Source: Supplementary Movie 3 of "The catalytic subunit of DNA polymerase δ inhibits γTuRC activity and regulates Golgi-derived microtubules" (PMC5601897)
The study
The authors change the level of PolD1 in cultured human hTERT-RPE1 cells, by siRNA or overexpression, and examine microtubule growth, Golgi organization and cell migration.

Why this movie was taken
It is the control for a wound-healing (scratch) assay. RPE1 cells transfected with a control siRNA were grown to a confluent monolayer and serum-starved for 24 h; the layer was scratched with a pipette tip, left to recover for 20 min, and placed in medium with 10% serum. A companion movie shows cells given a PolD1 siRNA. This is a single phase-contrast, grey-scale view with no fluorescent marker shown. At the start the scratch runs vertically between two sheets of cells. Frames are 5 min apart; the printed clock (h:min) runs from 00:00 to 19:40. Scale bar 20 µm, as stated in the legend.

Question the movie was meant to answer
How do the cells bordering a scratch behave over about 20 h when PolD1 has not been depleted?

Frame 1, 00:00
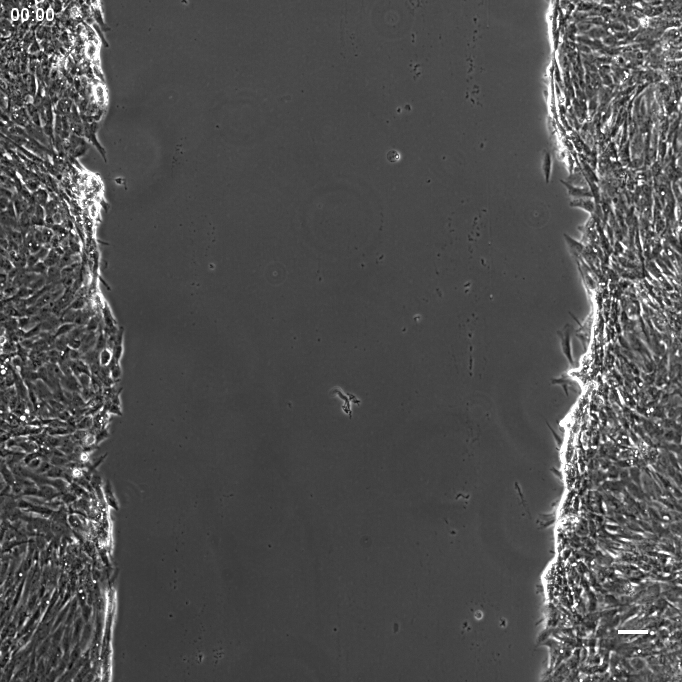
These RPE1 cells are immortalized human retinal pigment epithelial cells, packed in two confluent sheets and held largely quiescent by 24 h without serum. The scratch has removed their neighbours on one side, and serum has just returned growth factors. In other work on such cells, loss of contact plus serum activates Rac and Cdc42 at the free margin: actin polymerization pushes out lamellipodia, new adhesions grip the substrate, and myosin pulls the body forward. The Golgi and centrosome often reorient toward the wound, and Golgi-derived microtubules help send membrane and adhesion components to the front. PolD1 is at its normal level here, so this movie sets the baseline migration for comparison with depleted cells; phase contrast shows neither PolD1 nor microtubules.

At present the cells have barely begun to respond. Both margins are nearly straight and face an almost cell-free gap of roughly 300 µm by the stated scale bar. Their bright, thick rims suggest that border cells are retracted or heaped up by the scrape, rather than spread. Thin, dark spikes and a few flat, slender cells project from the margins, more on the right-hand sheet; these could be early protrusions or retraction remnants. Behind them, cells remain crowded and elongated in local swirls, with no common orientation toward the wound.

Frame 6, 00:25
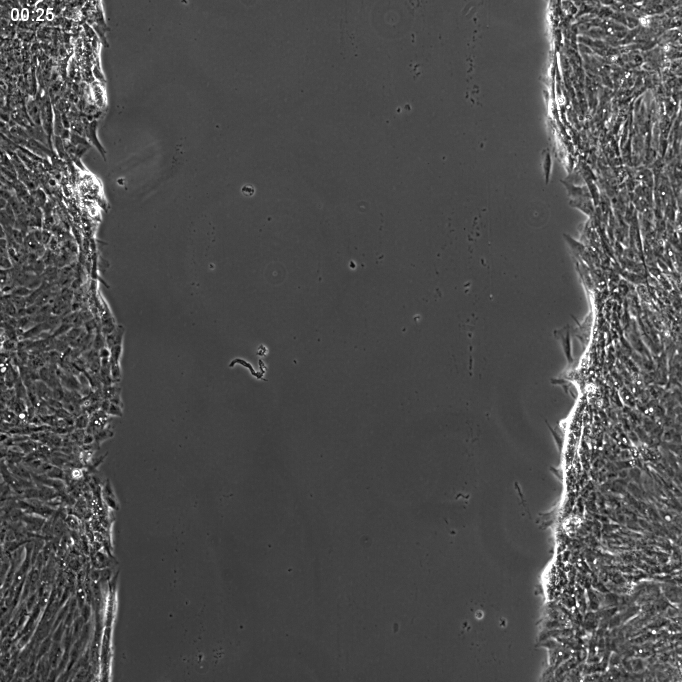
The border cells have still not begun to migrate: both margins lie where they were, to within about 1 µm, and the gap is as wide. The tissue is probably in a lag in which cells reseal, re-form adhesions and build a polarized actin network. Small changes fit this. Parts of the left rim look less bright and heaped, as if those cells are beginning to flatten, while a few cells on the right margin seem to spread slightly between their spikes. Most spikes kept their position and length, which favours anchored retraction remnants over active protrusions. Much of the right rim remains thick.

Two cells just inside the left margin that were rounded at the start are spreading again. The bright halo of the upper one fades within 15 min and leaves a dark, flatter body. In the lower one the halo splits into two bright arcs by 00:20–00:25, but these flank a single darkening body; no furrow or pair of separate cells appears, so this is better read as re-adhesion after the scrape than as division. A third, directly below, stays round and bright.

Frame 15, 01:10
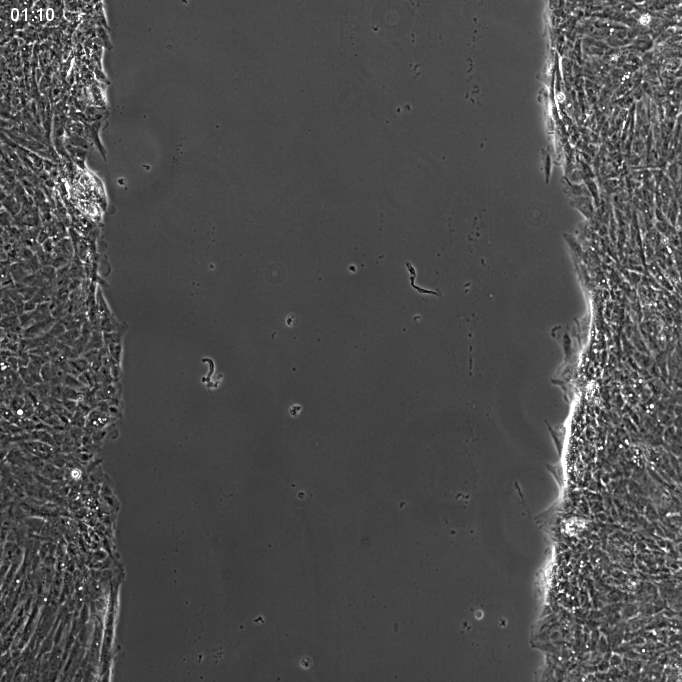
The border cells are moving out of the lag and starting to spread, although the sheets have hardly advanced and the gap is almost as wide. Along the right margin, the thick bright rim thins and breaks up, most clearly near its lower part, where a flat, fan-shaped lamella now extends past the former edge. This gradual change fits heaped cells flattening onto the substrate as they re-form adhesions. The heaped patches on the left margin also lose some of their brightness, and the rounded cell there whose halo had split is now one flat, dark body.

Several border cells now carry small, curled dark edges at their tips, on both sides of the wound. These look like membrane ruffles, probably driven by Rac-dependent actin polymerization, where the protruding edge lifts because it has not yet gripped. On the right, some spikes have broadened at their bases into thin sheets, so at least some belong to living, spreading cells rather than being inert retraction remnants, as I favoured earlier. The rows some 20–50 µm behind both borders slip about 1 µm away from the wound, probably because the cut sheet relaxes or the heaped cells spread backward too. Followers are therefore not yet being pulled forward.

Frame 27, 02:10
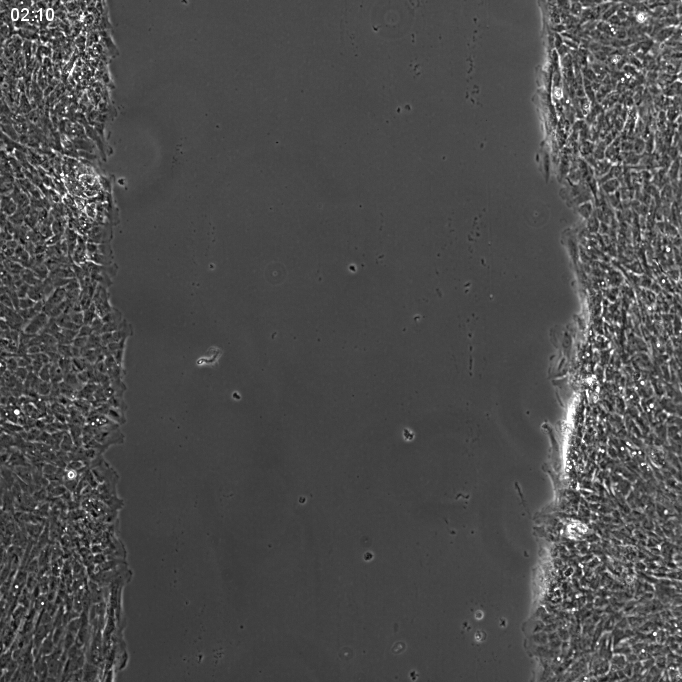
The border cells are now flattening along most of both margins, and this spreading gives the sheets their first measurable advance, about 3 µm per side since 01:10 and up to 5–7 µm in places. On the left, the most conspicuous heap resolves into separate, flatter cells, and the margin in front of it moves outward. On the right, the bright rim, a phase halo that marks thick cells, fades above and below and persists mainly along one central stretch. There, the cells probably remain folded or piled up, with few grips on the substrate.

Broad, thin lamellae with dark ruffled edges now occupy much of the border, notably low on the right, replacing isolated spikes. Actin polymerization probably pushes these edges out while new adhesions hold them. The modest, gradual advance fits cell spreading better than whole-cell migration: rows about 35–50 µm behind the border still drift roughly 0.5–1.5 µm away from the wound while the edge moves into it. Those low in the left sheet still lie nearly parallel to it, so strong collective pulling from the border is not yet evident.

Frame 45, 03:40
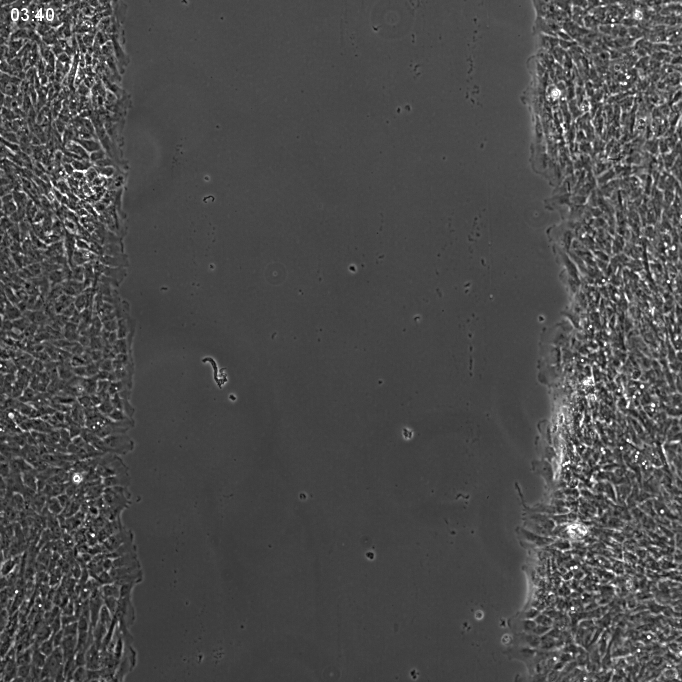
The border cells now advance as an almost continuous front on both sides, each margin gaining mostly 3–10 µm, about 6 µm on average by the stated scale bar, or 4 µm/h, faster than in the first two hours. The last heaped cells on the right are unfolding: their bright central rim fades steadily, to about half its initial excess brightness by 02:40 and roughly a quarter by now, and thin lamellae extend in front of it. These cells are probably gaining enough adhesions to hold their actin-driven edges on the substrate, though a thick stretch remains.

Much of this advance is still spreading, but the followers' backward slip has ended. The rows just behind both borders now move toward the wound at about 2 µm/h, while rows 50 µm back are almost still. A rounded cell a few rows inside the left margin, which had drifted back, also returns about 3 µm toward the wound. Pulling has therefore probably begun to reach the first rows. Several border cells in the lower half now point into the gap, but deeper cells still lack a shared orientation. One slender spike low on the right has not changed, so it is probably an inert retraction remnant.

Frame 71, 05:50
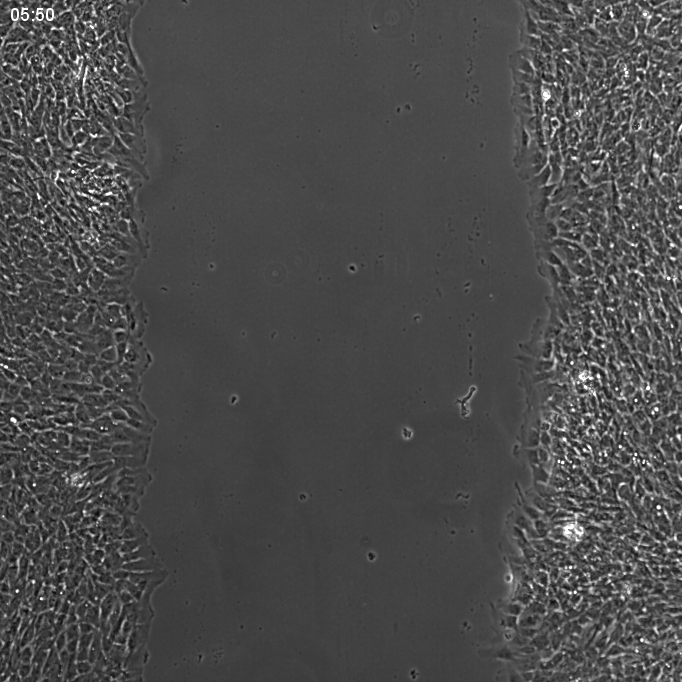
The border cells are now shifting from spreading to migrating. Each margin gains roughly 5–17 µm, most often about 11 µm or 5 µm/h, and dark cell bodies, not just thin lamellae, lie ahead of the 03:40 edge. Myosin contraction probably pulls these bodies toward new adhesions at the front. Rows 30 µm back follow at about 2 µm/h, those 50 µm back at about 0.5 µm/h, so the pull is reaching inward but weakens quickly. The last heaped cells in the central right margin finish unfolding by about 05:00, leaving separate flat cells with lamellae in front.

On the left, the front breaks into pointed cells joined by concave stretches, which suggests neighbours remain attached and under tension. Behind its middle, cells begin to lie toward the wound. The low right spike keeps its tip position while cells catch up with it, supporting an inert remnant.

One cell about 40 µm inside the upper left sheet divides: it rounds from 04:00, splits into two bodies at 04:25–04:30, and the daughters flatten by about 05:00. This is probably too soon for serum to have driven it from quiescence, so starvation arrest was incomplete. It also tests the scale: rounded, it would be only about 7 µm wide and 180 µm³, barely more than the 140 µm³ of RPE1 metaphase chromosomes alone (PMC11346515). The stated bar therefore probably understates real lengths and speeds; comparisons within the movie stand.

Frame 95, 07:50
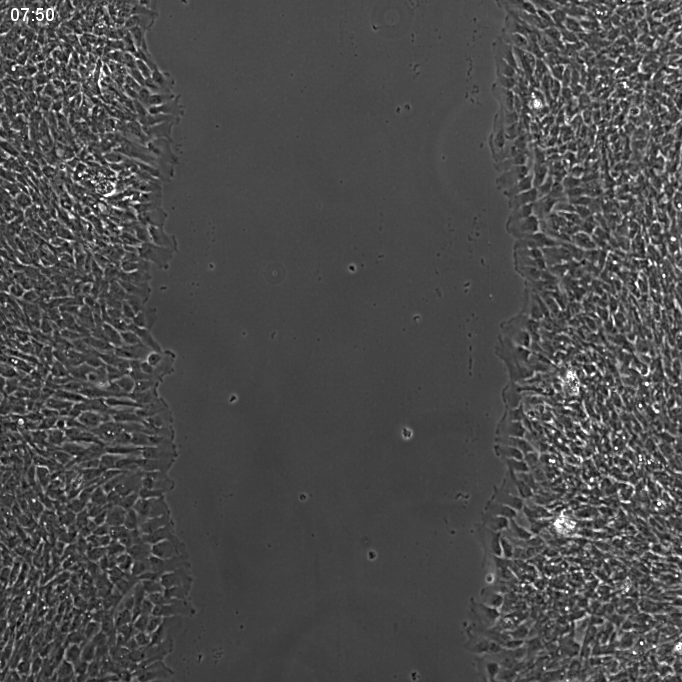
The two sheets now migrate collectively: movement reaches beyond the border cells into the rows behind. Most of each margin gains about 10–20 µm, near 15 µm, so the pace rises from about 5 to 7.5 µm/h. Rows just behind the edge move at 5–6 µm/h, those 30 µm back at 3–4, those 50 µm back at 2, and those 70 µm back at less than 1 µm/h. The rounded cell high on the right and the bright cluster lower down also shift 5–7 µm wound-ward. Since followers lag behind the border, the tissue is stretching as well as moving, probably as leaders pull followers through cell junctions.

Cell alignment supports this. In the middle of the left sheet, cells several rows deep form a broader band elongated toward the gap. Just above it, one stretch of margin advances only about 3–5 µm, so pulling is uneven. Elsewhere border cells keep broad lamellae but stay joined, and none escapes alone. One left border cell develops a thick, bright-rimmed body, yet it pushes out a ruffled lamella at the same time, so it is a leader with a raised body rather than a cell rounding for mitosis.

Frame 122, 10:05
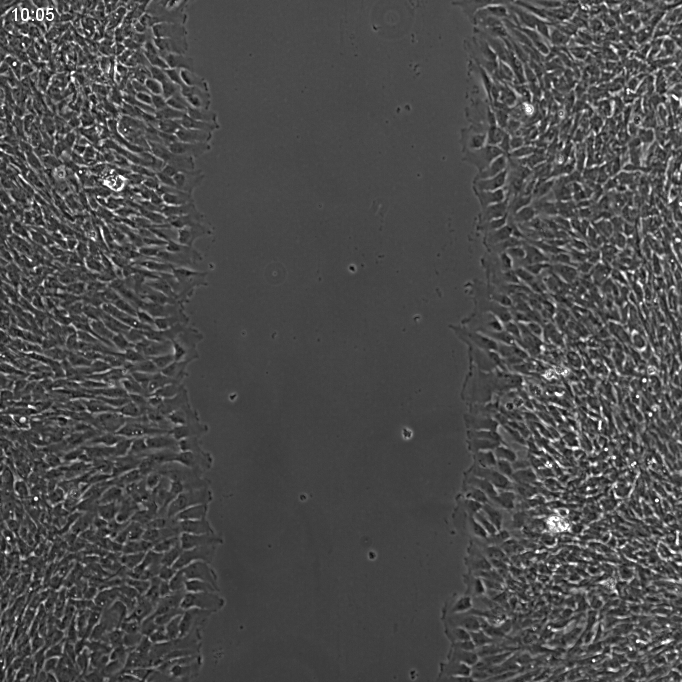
The sheets keep migrating collectively and faster, at about 9 µm/h against 7.5 before. Most of each margin gains roughly 15–25 µm, leaving a gap of about 175 µm by the stated scale. The left stretch that lagged earlier advances about 30 µm and draws level, probably as neighbours pulled through intact junctions and local lamellae gripped.

Coordination now reaches deeper. On the left, the band of cells elongated toward the gap broadens through the middle of the sheet, and on the lower right, rows behind the border turn the same way. Rows 30 µm back now move at about 5 µm/h, those 50 µm back at 3–4, those 70 µm back at 2 and those 100 µm back at about 1, while cells near the border become larger and flatter, so the tissue is still stretching.

A pointed right border cell extends ahead of its neighbours but stays attached, like a local leader. At the lower right margin, two border cells that already lay side by side slide apart by 08:35. A small bright sphere settles beside them and persists unchanged, probably cell debris, so no division occurs there. The thick-bodied left border cell also stays single.

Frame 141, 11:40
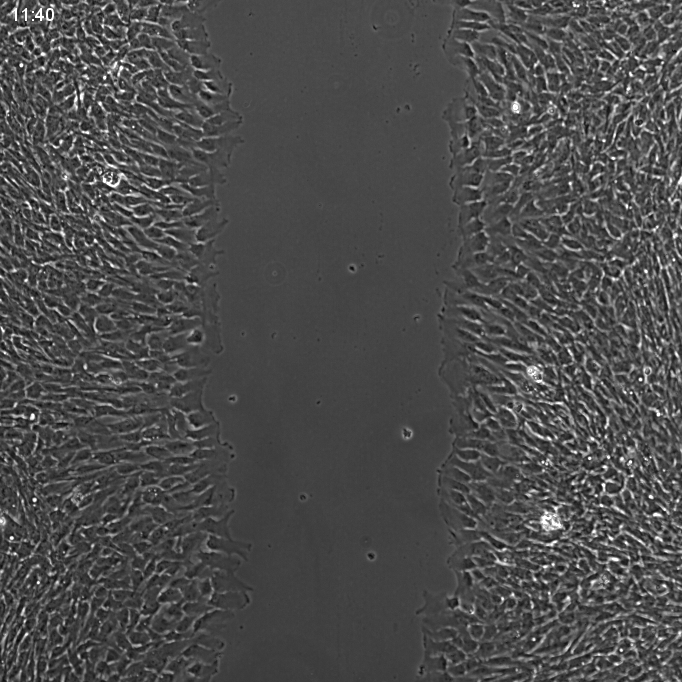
The sheets keep closing the wound as cohesive fronts, at about 8 µm/h. Most of each margin gains about 10–18 µm, leaving roughly 150 µm by the stated scale bar. The pointed right border cell loses its lead as neighbours on both sides catch up, so it was a temporary leader in a front where the leading role is shared. Low on the right, another border cell extends a fan-shaped lamella about 15 µm while its dark body moves less, so protrusion there runs ahead of contraction.

Follower movement falls off smoothly with depth, from about 5–6 µm/h at 30 µm to about 4 at 50 µm. It now reaches further in the right sheet, where rows 100 µm back move at about 2 µm/h, than in the left, where they move at less than 1. A bright cluster behind the central right margin travels about 13 µm, faster than the cells around it, so it is probably loosely attached material carried over the sheet and a poor guide to follower speed. Pulling probably passes deeper where cells share an orientation.

The thick-bodied left border cell is still compact and bright-rimmed from about 10:50, with a broad lamella in front and no division.

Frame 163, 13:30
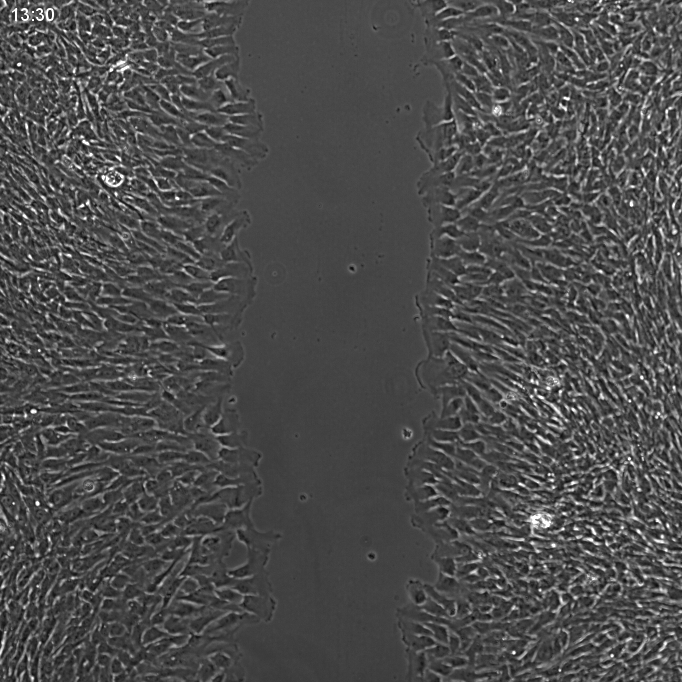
The sheets continue to close the wound collectively at about 9–10 µm/h per side: most of each margin gains about 15–20 µm, leaving roughly 115 µm. Low on the right, the border cell whose fan-shaped lamella led earlier now brings its body forward: its tip gains about 10 µm, its dark body about 20 µm, mostly before 12:55. This fits myosin pulling the body toward adhesions made earlier beneath the lamella.

Followers keep moving with a steady gradient: rows 30 µm back at about 5–6 µm/h, 50 µm back at 4–5, 70 µm back at about 3 and 100 µm back at about 2, now on both sides. The rounded cell behind the upper right margin moves about 13 µm toward the wound, close to the pace of its neighbours, and the lower right cluster about 8 µm. The central right cluster dims and breaks into pieces that move apart, as expected of loosely attached material.

Low on the left, a smooth opening appears between neighbouring border cells behind a continuous edge, probably a local stretch or junction gap; the front stays cohesive.

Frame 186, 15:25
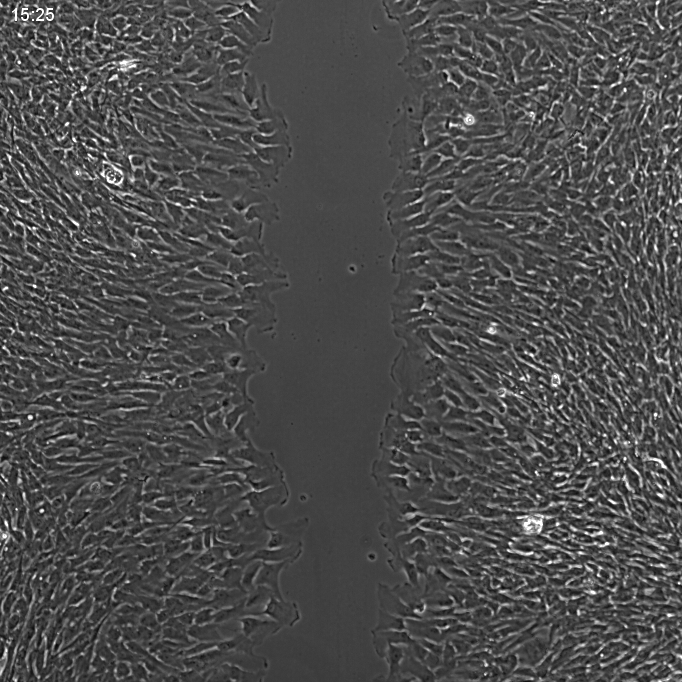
The two sheets go on migrating as cohesive fronts, with no sign of slowing as they converge. Most of each margin gains about 15–20 µm, or 8–10 µm/h, leaving a gap of roughly 75–80 µm that narrows to about 50 µm in the lower part. No cells have yet met across it, so contact cannot have stopped protrusion. In the central right margin, the broad, flat border cell carries its lamella and body forward together, suggesting balanced protrusion, adhesion and contraction.

Followers still lag in proportion to depth: rows 30 µm back move at 6–7 µm/h, those 100 µm back at about 2.5 and those 130 µm back at 1–2, so deeper tissue still mainly stretches. The rounded cell behind the upper right margin moves about 18 µm, nearly twice as fast as the cells around it, so it is probably only loosely coupled to the sheet. Its far rows, above and in the middle, remain parallel to the wound, while those in the lower part already lay toward it at the start.

The opening low on the left is no longer visible, supporting a transient gap. An elongated bright body behind the central right border becomes compact by about 15:10–15:25, possibly a cell rounding or detaching; no daughters are visible.

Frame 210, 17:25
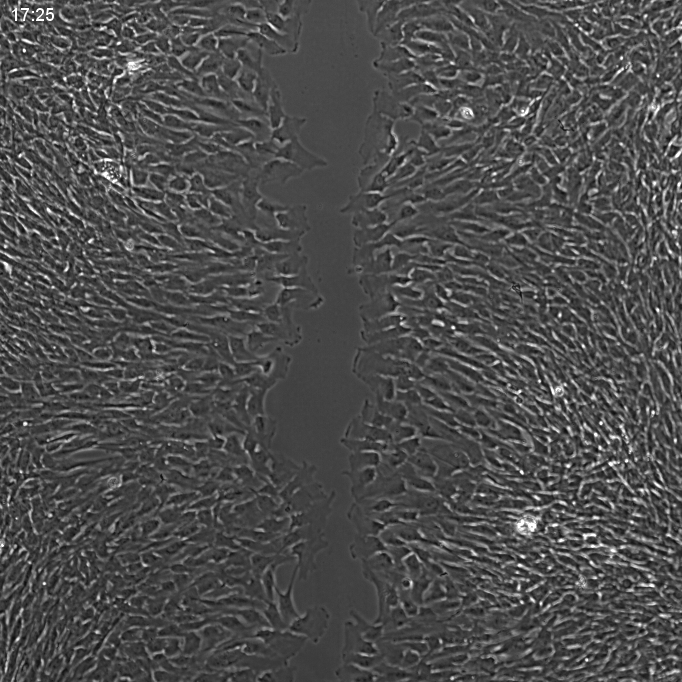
The two sheets are still closing the wound collectively, but no longer evenly: the right border holds about 10 µm/h, gaining around 20 µm, while the left slows to about 5–6 µm/h, a median gain of only 11 µm. The gap is mostly 30–60 µm, and about 15–20 µm at its closest points low in the wound. No clear contact bridges it, so contact inhibition has probably not yet caused the left side's slowing. The step from 17:00 to 17:05 carries three to four steps' worth of change, so recording probably paused there; true speeds are slightly lower.

The fronts also become more ragged. On the upper left, a pointed border cell extends ahead from about 16:30, still attached behind, while the concave stretches beside it hardly advance or draw back slightly. Lower left cells stretch into thin arms around another concave margin. A slit behind the upper right edge widens from about 16:15 into a smooth opening by 16:40. Protrusion and traction are probably locally outrunning follower supply, straining junctions without breaking the sheets.

The rounded upper right cell stops while the cells around it keep moving at about 4 µm/h, so it does not report the tissue; rows 30–130 µm back still follow at 6 to 1 µm/h.

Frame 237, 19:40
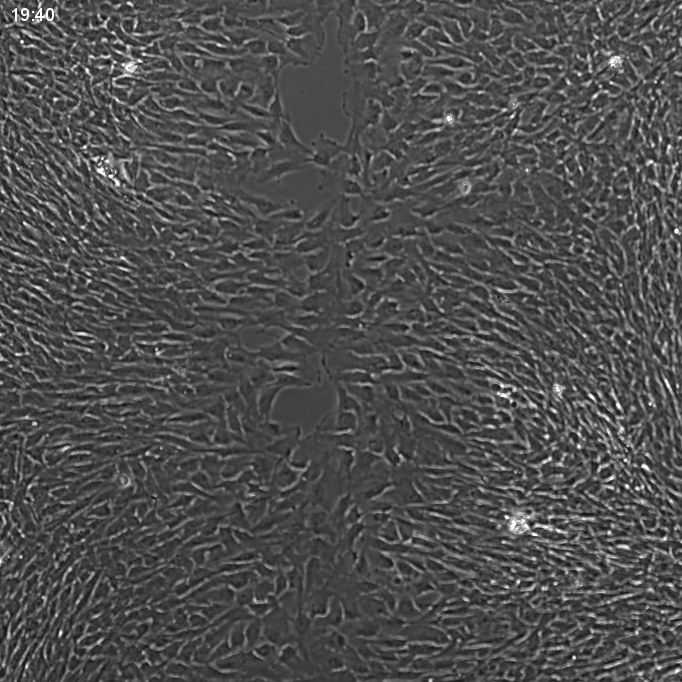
The two sheets are now joining, so migration is giving way to a continuous monolayer along most of the wound. Border lamellae meet first in the lower part, from about 17:50 to 18:30, and the central fronts follow by about 19:20. Cells at the seam stay thin and flat, without obvious piling up, which fits contact inhibition of protrusion and new junctions, though phase contrast cannot show either. The pointed upper left cell reaches the opposite sheet by about 18:55, helping divide the remaining wound.

Closure stays incomplete where the left margin is concave: those edges barely move, while the right border supplies most of the advance. Their smooth arcs suggest tension, possibly along an actin cable. The opening behind the upper right edge is no longer visible, but a small one forms within the left sheet from about 18:05, so stretching persists. Deep in the upper right sheet, a cell rounds at about 19:20 and turns bright and lumpy; whether it is dividing or dying is not clear.

Overall, these control cells average roughly 7 µm/h per side by the stated bar, which probably understates the true speed. About 4% of the original wound area remains open.

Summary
Two largely quiescent RPE1 sheets, released from contact on one side and given serum, closed most of a roughly 290 µm wound by collective migration. From 00:00 to about 00:25 the borders barely moved, and until about 02:10 the rows behind them slipped 1–2 µm away from the wound. By 02:10, heaped border cells were flattening and extending ruffled lamellae, and spreading gave the first small gain. The last folded rim on the right opened by about 05:00, as cell bodies began to follow. Speed per side rose from about 3–4 µm/h at 02:10–03:40 to 7.5 by 07:50, then stayed at 8–10 until about 16:00, when the left side slowed. The gap was about 215 µm at 07:50 and 115 µm at 13:30. Movement spread inward with time, always weaker with depth. Lamellae met low in the wound from about 17:50 and centrally by 19:20; at 19:40 a few openings remained. In other cells, Rac-driven actin extends such edges, myosin pulls bodies forward and junctions transmit the pull; the movements fit this, but phase contrast shows none of these molecules.

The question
With PolD1 not depleted, border cells flatten, extend lamellae, stay attached to their neighbours and lead both sheets until about 96% of the wound area is covered by 19:40. The movie answers this clearly for behaviour: compare 00:00, 02:10, 07:50, 13:30 and 19:40. Each side averages about 7 µm/h by the stated bar, but a dividing cell would then be only 7 µm wide, so real lengths and speeds are probably larger. Recording also seems to pause near 17:00. It answers only partly how border cells polarize, because the Golgi, centrosome and microtubules are not visible. In the depleted companion movie, measured the same way, the gap falls from about 263 to 88 µm by 17:25, about 5 µm/h per side against 7 here, and it is still open at 19:40. That agrees with slower migration, but one field each gives no measure of variation; replicate wounds, measured PolD1 levels and rescue are needed.

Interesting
First, motion and orientation spread backward. Rows 50 µm back reach 2 µm/h by 07:50 and rows 100 µm back do so by about 11:40 on the right. A deep band on the left turns toward the gap, while the upper and middle far right rows stay parallel to the wound even at 19:40. Pulling through junctions could cause this; the motion is clear, the cause uncertain. Traction-force microscopy with α-catenin depletion would test it.

Second, openings form inside the moving sheets (low left at 13:30, upper right from 16:15, left from 18:05), and the first two disappear. Fronts may outrun their followers and strain junctions, while smooth concave edges, which stall, may carry actin cables. I am confident of the openings, less of the mechanism. Live actin, myosin and cadherin imaging with laser cuts would test it.

Third, closure seems to rely mainly on spreading and movement: border cells enlarge, and only one division is clear, in the upper left sheet at 04:25. Confidence is moderate, since phase contrast can miss divisions in crowded sheets. Nuclear tracking with and without a cell-cycle inhibitor would separate growth from stretching.

